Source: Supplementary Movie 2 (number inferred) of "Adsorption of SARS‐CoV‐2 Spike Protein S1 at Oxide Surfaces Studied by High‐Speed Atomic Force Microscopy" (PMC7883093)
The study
The authors use high-speed atomic force microscopy in liquid to follow recombinant SARS-CoV-2 spike subunit S1 on two single-crystal oxides, Al2O3(0001) and TiO2(100), in three electrolytes. The oxides model the native oxide films on Al- and Ti-based objects.

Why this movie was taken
It covers one condition, 5 µg/ml S1 on Al2O3(0001) in 10 mM Tris with 165 mM NaCl, pH 7.5, roughly mimicking airway mucosal secretions. There are no cells and no fluorescent label; colour encodes surface height, presumably brighter for higher. Single panel, 1 × 1 µm scan, 51.2 s per frame, drawn line by line. The 0 s frame is the cleaned substrate in buffer before protein; the first scan with protein began 120 s after injection. The colour height range may differ between the 0 s frame and later ones. The printed clock runs from 0 to 6041 s. Scale bar 200 nm.

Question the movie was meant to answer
How does the surface change, if at all, over time with S1 in this electrolyte?

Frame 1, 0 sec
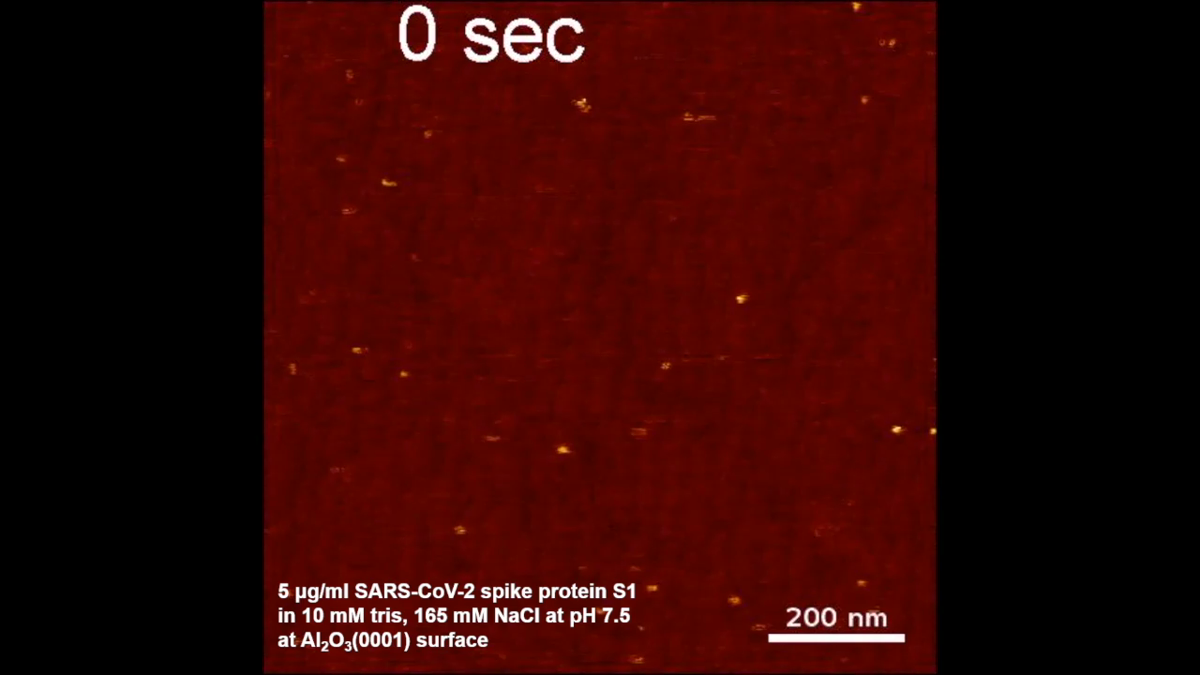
The system is a single protein meeting a bare mineral surface. S1 is the outer part of the coronavirus spike: it carries the N-terminal domain and the receptor-binding domain that docks onto ACE2, and it is coated with glycans. Here it is a free recombinant subunit, without the S2 stalk or virus membrane, so it can attach only through its own residues and sugars. The S1 monomer has a calculated isoelectric point near 8.7 (PMC10460073), so it should be positive at pH 7.5, while electrokinetic work puts that of c-plane alumina near pH 4 (PMC4084798), so the oxide is probably negative. They should attract, but at 165 mM NaCl charges are screened beyond about 1 nm, leaving mainly short-range contacts. The experiment asks whether S1 reaching the oxide by diffusion stays, leaves, spreads or clusters over about 100 minutes.

No S1 is present yet. The hydrated oxide is nearly flat and featureless, with only a few dozen isolated protrusions, mostly some 10–20 nm wide. These must be pre-existing material, probably residue from cleaning or the buffer. Several are broken into streaks along the scan lines, suggesting that they are loosely held and shift under the tip. Because they are roughly as wide as an S1 molecule would appear, single spots later cannot be assigned to S1 by size alone; a sustained rise in number or coverage would be stronger evidence.

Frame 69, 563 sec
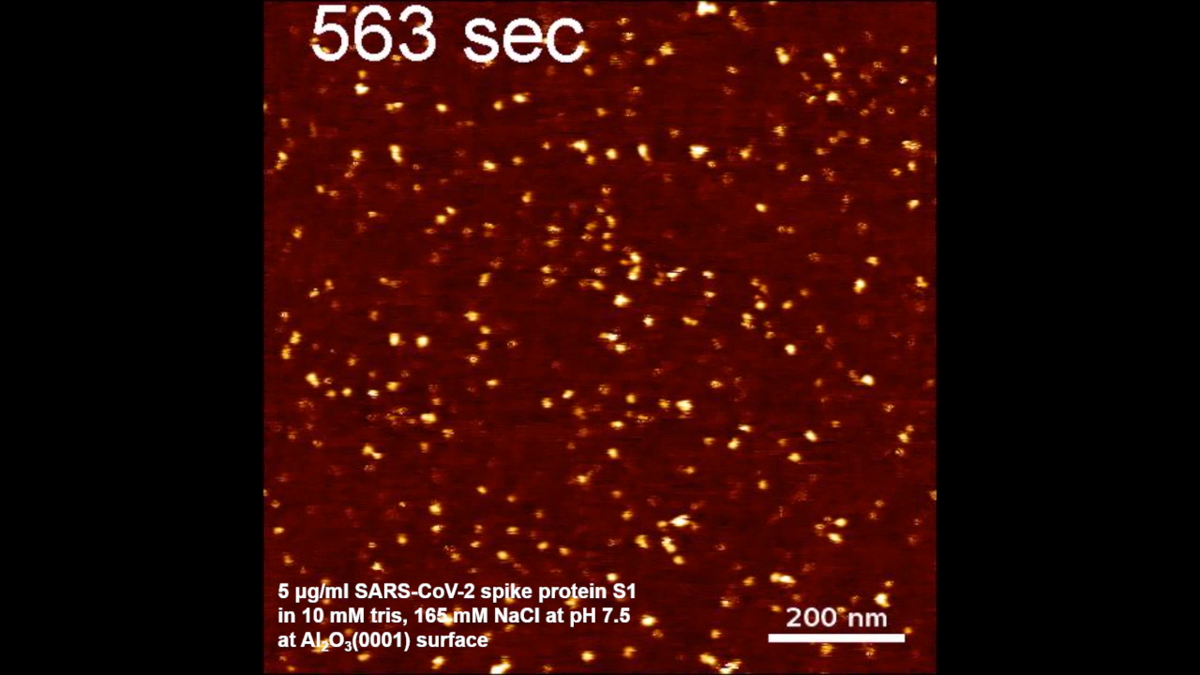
S1 has adsorbed to the alumina, mostly as scattered single particles, and most of the gain came early. A few dozen spots have become a few hundred per µm², and this rise was already largely in place by 102 s. Coverage then stays near a few percent, so a change in height scale alone cannot explain it.

Diffusion could have delivered roughly ten times more S1 in this time by a rough estimate, so most arrivals probably fail to stick or soon leave; displacement by the tip may contribute. This fits the weak, screened attraction expected here.

Binding strength appears to vary. Some taller particles, perhaps small oligomers or better-anchored S1, recur from scan to scan with the same shared drift, so they are held in place. Many smaller ones are ragged or do not recur, suggesting rocking, hopping or exchange, which 51 s scans cannot separate. Some particles touch, but neither a growing island nor a continuous film has formed.

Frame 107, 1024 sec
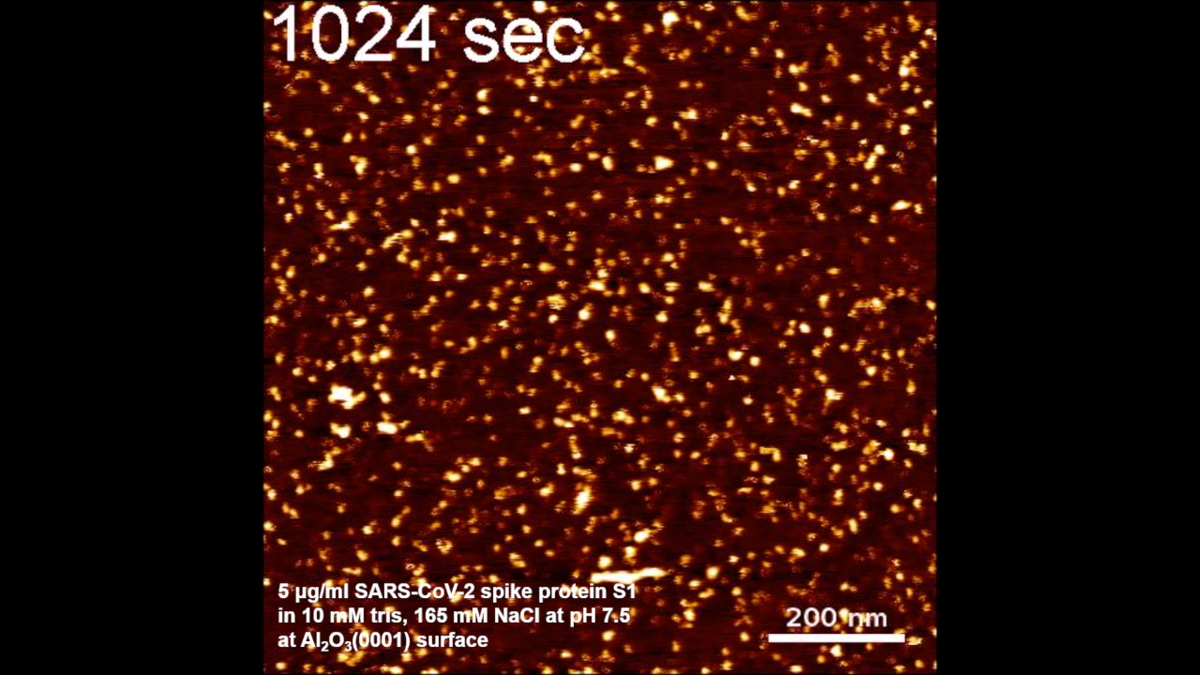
S1 is accumulating on the alumina again after a pause: particle number was nearly level from about 150 to 560 s, starts to climb at about 600 s and has risen about 2.5-fold by 1024 s, to more than a thousand per µm².

New particles appear across the bare oxide between existing ones, so S1 is probably landing from solution at scattered sites rather than extending islands. Lasting gains outnumber lasting losses several-fold, and about nine in ten tall particles seen at 819 s are found again in each later scan checked, so most of what lands firmly stays. Ragged, loosely held particles persist among them. Why uptake quickened is unclear: slow mixing, gentler tip contact or help from S1 already bound could contribute.

A compact cluster and a roughly 100 nm elongated deposit are both absent at 717 s and fully formed at 768 s, then persist without clear growth. Their arrival within one scan favours preformed material from solution or from the tip; whether they are S1 is unknown. Much oxide remains exposed.

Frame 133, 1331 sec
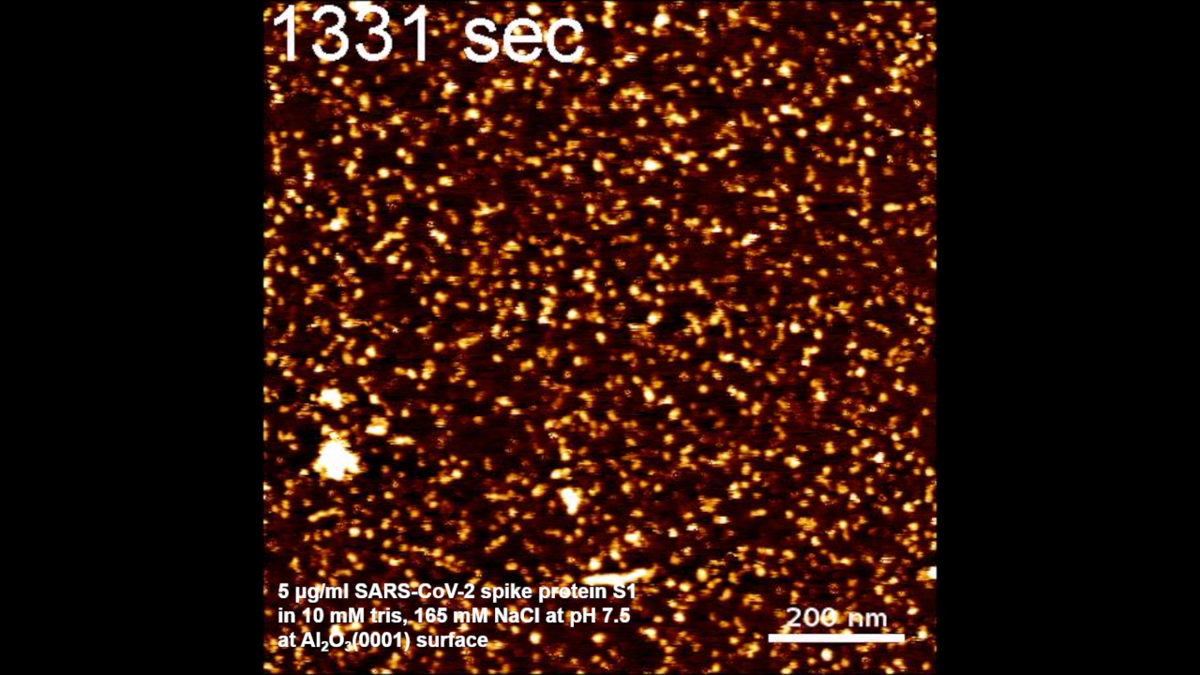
S1 keeps accumulating on the alumina by scattered attachment. Particle density rises gradually, perhaps by half since 1024 s, as new particles fill bare oxide between those already held. Many taller particles keep their relative positions, so retention still exceeds loss. Uptake has not visibly saturated: S1 particles remain mostly separate, with exposed oxide between them and no continuous layer.

A second, abrupt process adds to this. An aggregate about 65 nm across is absent at 1228 s, fully formed at 1280 s and little changed at 1331 s. Its appearance within about one scan, without obvious loss of surrounding particles, favours a preformed clump landing from solution or shed by the tip over gathering of neighbouring S1. It could contain many S1 molecules, but height alone cannot identify it. The dark band beside it is probably a scan-line levelling or feedback effect, not cleared protein. A smaller deposit nearby thickens by about 1075–1126 s, then persists, so some clusters may gain material locally.

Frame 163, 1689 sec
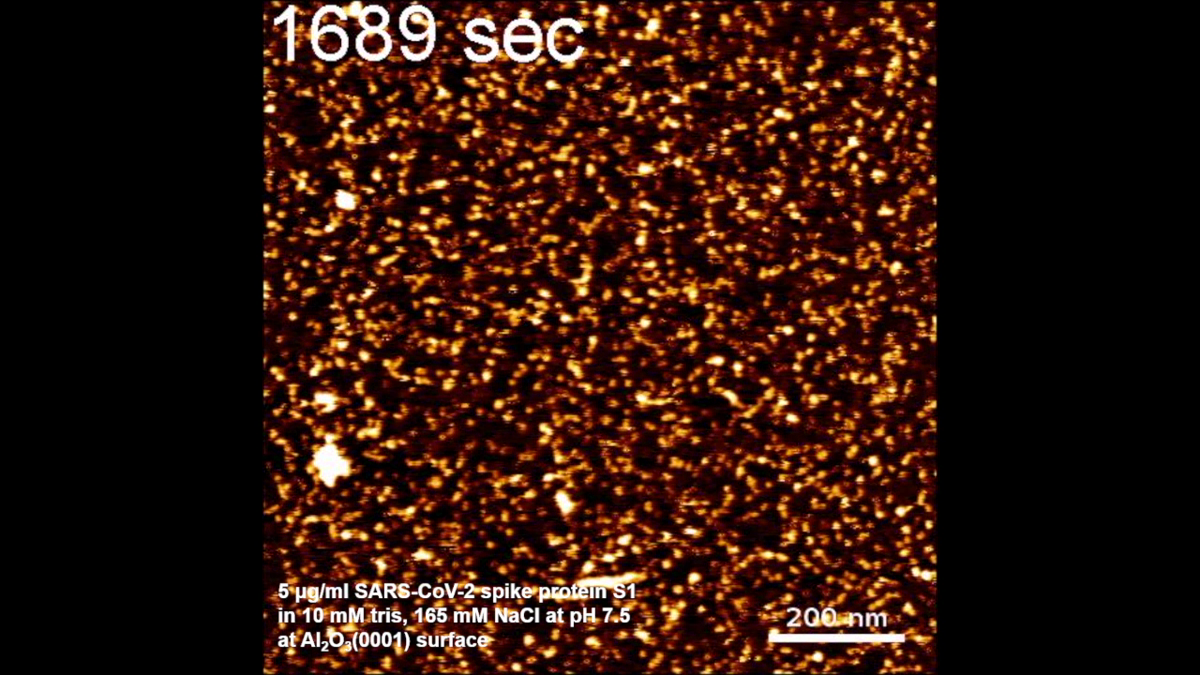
S1 continues to build up on the alumina without reaching saturation. Particle density rises by about a quarter to a third through the interval, and attachment still occurs in gaps across the whole field, with lasting gains about twice as frequent as lasting losses.

The layer is now becoming crowded. More S1 particles touch their neighbours, forming short chains and bent rows, including one that is recognisable from about 1433 s onward. Such contacts are expected when molecules land at random on a filling surface, and tip broadening merges close neighbours, so they do not yet show that S1 molecules attract one another. Persistent contacts do suggest limited sideways movement, while ragged particles show that some S1 remains loosely held. Bare oxide still separates most groups.

Another compact clump, about 30 nm wide, appears by 1433 s, looks fuller by 1484 s and then persists. The large aggregate does not visibly grow, so it is not acting as a strong sink for arriving S1; most uptake remains dispersed.

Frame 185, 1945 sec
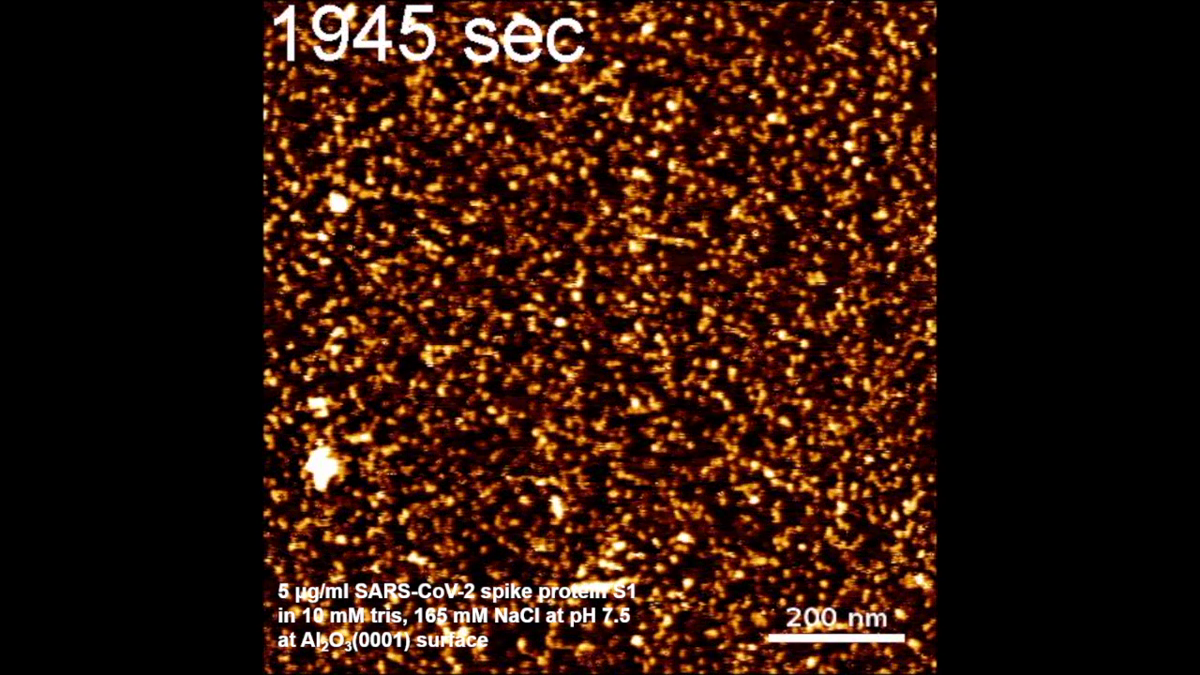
S1 is still accumulating, but this interval adds more modestly to an already crowded layer: particle number and coverage rise by about a tenth, with particles filling small gaps throughout the field. Slower net uptake would be expected once attached S1 blocks landing sites, but tip broadening merges neighbours and hides additions, so the movie cannot yet show that binding is saturating. Oxide-level gaps remain.

Part of the layer is firmly held. A short upright row and several taller particles keep their arrangement across all the scans, apart from shared drift. Other contacts are less durable: a bent row stays recognisable until about 1894 s, then becomes weaker and broken by 1945 s. S1 there may have shifted, left or been disturbed by the tip. A thin line appearing by 1945 s runs along the scan direction, so it is more likely a dragged particle than a fibre.

The large aggregates do not grow, and a smaller clump looks thinner at 1945 s, so clustering still does not drive uptake.

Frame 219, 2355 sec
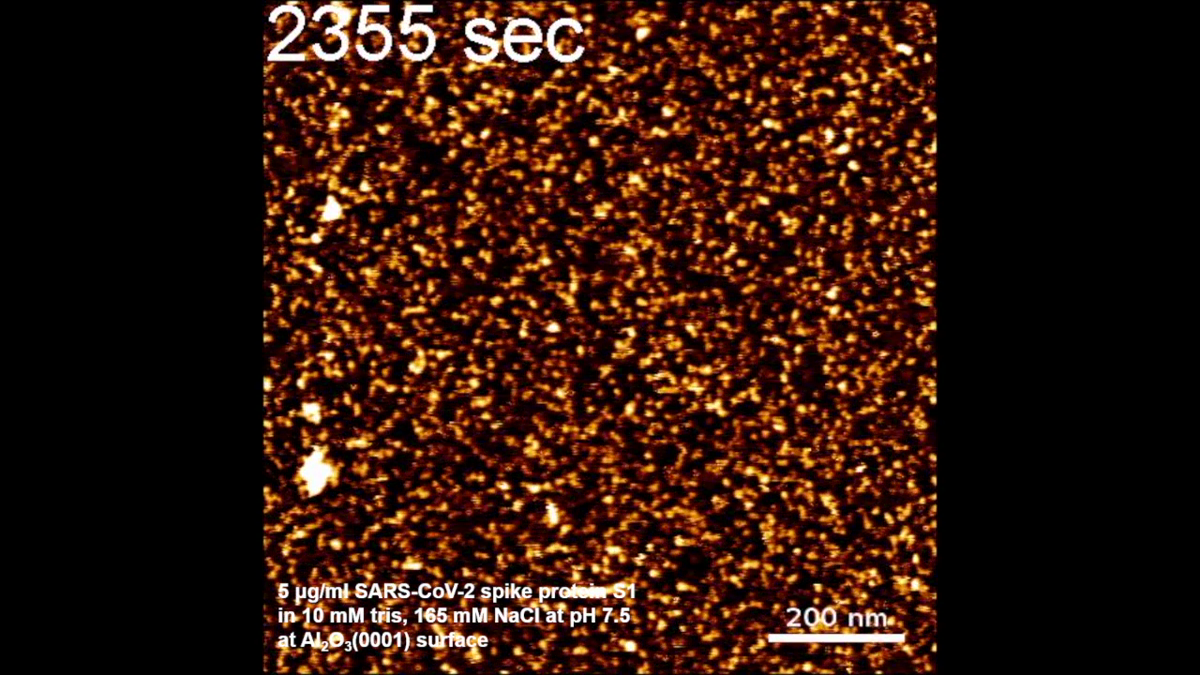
Net S1 uptake on the alumina has slowed sharply but has not stopped: particle number and coverage creep up by about 5 % since 1945 s, and lasting gains still outnumber lasting losses, by roughly three to two. The layer is a crowded network of separate and touching particles with oxide-level gaps. Many remaining gaps are probably too small or too weakly binding to hold another S1, and tip broadening could hide some filling.

The layer is not static, although most of it is retained. Most taller particles keep their arrangement, but one standing tall at 1945 s becomes ragged by about 2252 s and is no longer prominent at 2355 s, so S1 there has left, flattened or been moved by the tip. A few new tall particles appear elsewhere, including one in the upper right that is present from 2048 s onward.

The largest aggregate does not grow. The clump that thinned at 1945 s is full again by 2201 s, so that thinning was probably a tip effect rather than lasting loss. The thin line vanishes by 1996 s, supporting a dragged particle.

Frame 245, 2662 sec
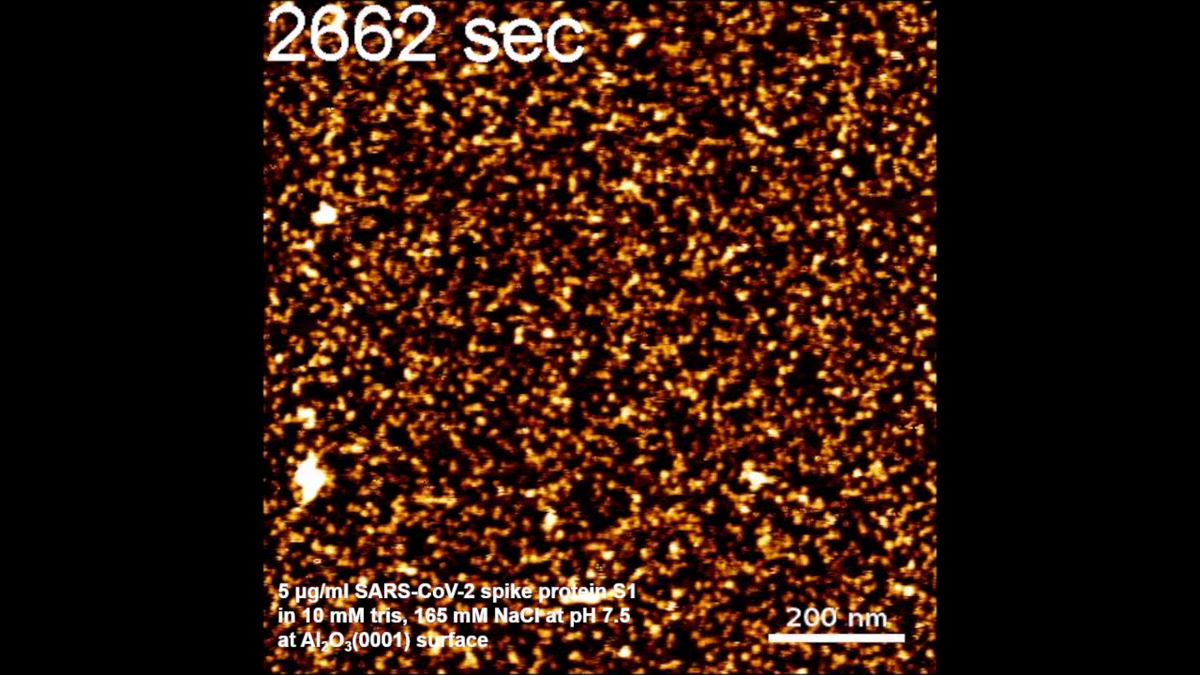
The S1 layer is still filling slowly: coverage rises by about a tenth over this interval and lasting gains are about twice as frequent as lasting losses, while separate and touching particles still leave oxide-level gaps. Particle number rises less, by about 5 %, so part of the new S1 is probably lodging beside particles already held rather than standing alone.

Retention remains uneven. Two neighbouring tall particles near the middle of the field keep their spacing in every scan, so both are firmly held. A bent group to their left loses much of its upper part by about 2457 s and survives mainly as a compact spot, and a tall particle in the upper right that had been bound since 2048 s is gone by 2457 s. S1 at these places has left, flattened or been pushed aside.

A clump about 40 nm wide is absent at 2611 s and present at 2662 s, again favouring arrival of preformed material or transfer from the tip; one scan cannot show whether it will stay. The largest aggregate does not grow. The upper clump becomes broader, perhaps by rearranging, although a changed tip could also reshape it.

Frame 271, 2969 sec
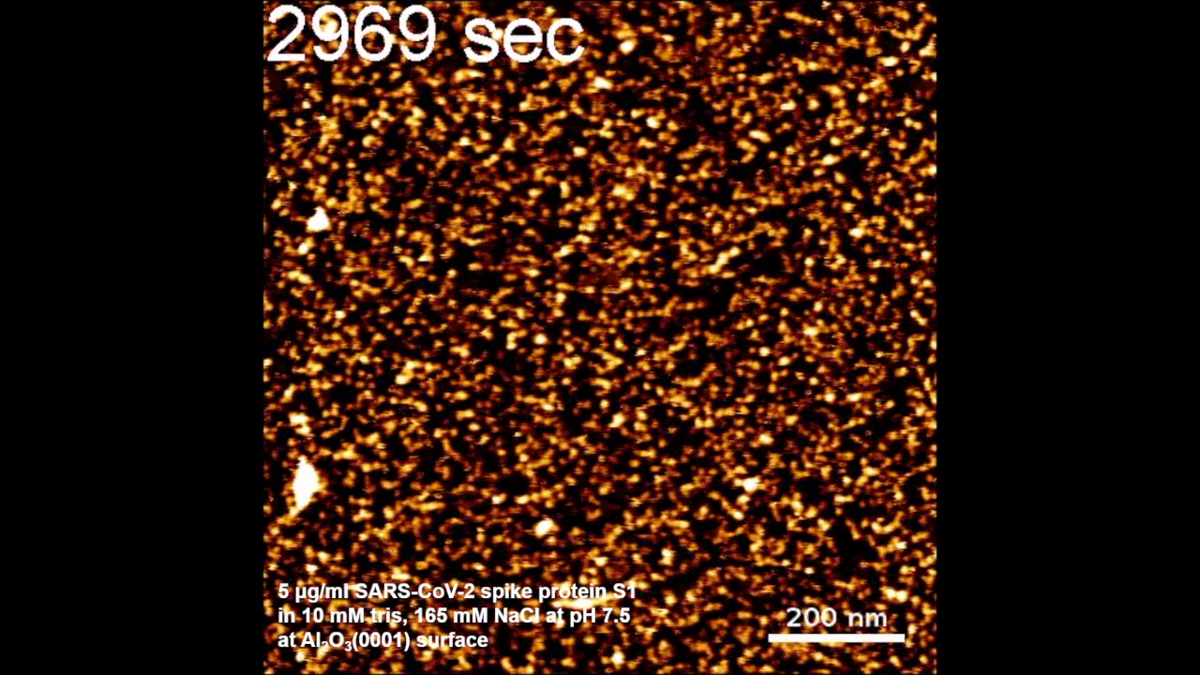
The S1 layer keeps thickening into its gaps, although more slowly: coverage rises by about 5 % over the interval while the number of separate particles no longer increases. New S1 is therefore probably joining existing groups or narrowing the spaces between them. The largest aggregate appears narrower rather than wider, about 40 nm across instead of 50 nm, so a blunter tip is an unlikely cause of the gain. The crowded network still has oxide-level gaps, and the two neighbouring tall particles in the middle keep their spacing, so some S1 is firmly held.

The clump that appeared by 2662 s does persist, but it shrinks in steps, losing its side lobes and ending as a compact spot roughly half as wide by about 2918 s. Loosely attached material has probably dissolved away, settled lower or been scraped off by the tip. A clump nearer the bottom centre does the reverse, changing from ragged to fuller and smoother by 2764 s, then holding that form, perhaps by gaining material or settling more firmly.

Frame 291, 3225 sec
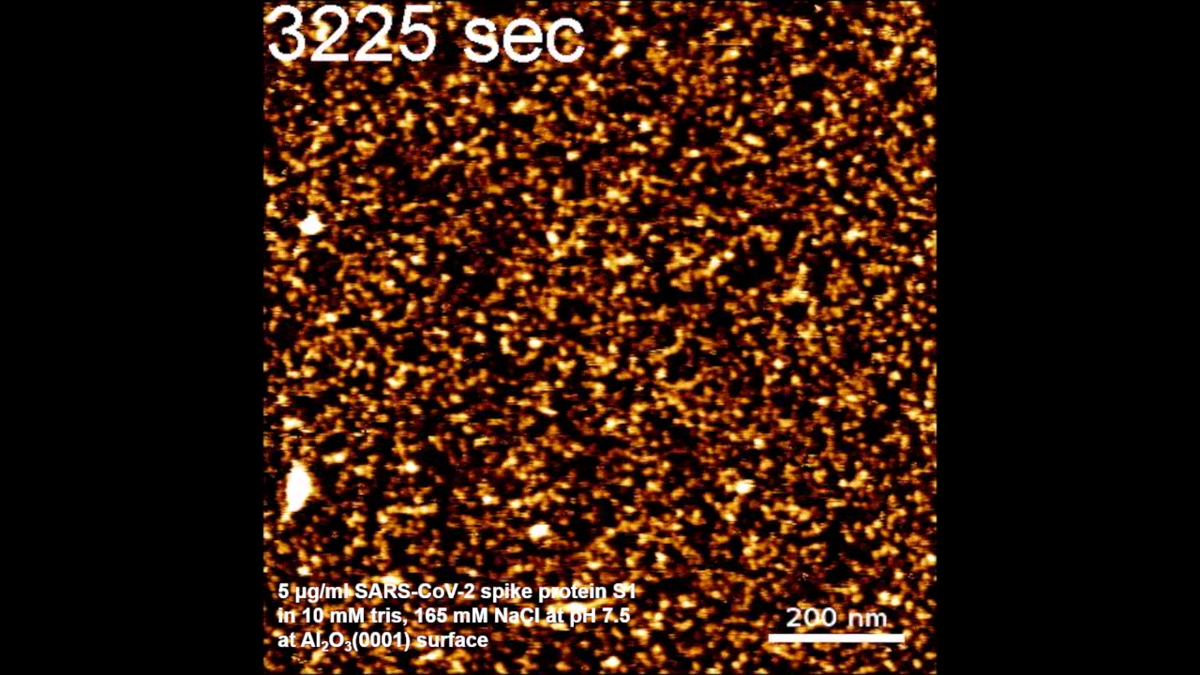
The S1 layer is levelling off, while its local arrangement keeps changing. Coverage gains a last few percent up to about 3200 s, and lasting gains and losses are now nearly equal. Bare oxide persists between the chains, so the surface still does not close into a continuous film.

Much of the layer is held in place. The tall pair in the middle, a rod-like particle about 35 nm long in the upper right and a short bright row below it keep their arrangement across the scans. To the right of that row, the S1 network reorganises: a slanting chain gives way to an arch and a short upright segment, and the gap beneath is broad by 3225 s. S1 there has probably shifted, exchanged or been nudged by the tip, which this movie cannot separate.

A new tall particle appears left of the row only at 3225 s, while a clump near the top loses height after about 3072 s. Such offsetting changes fit a layer approaching balance. The largest aggregate still does not grow.

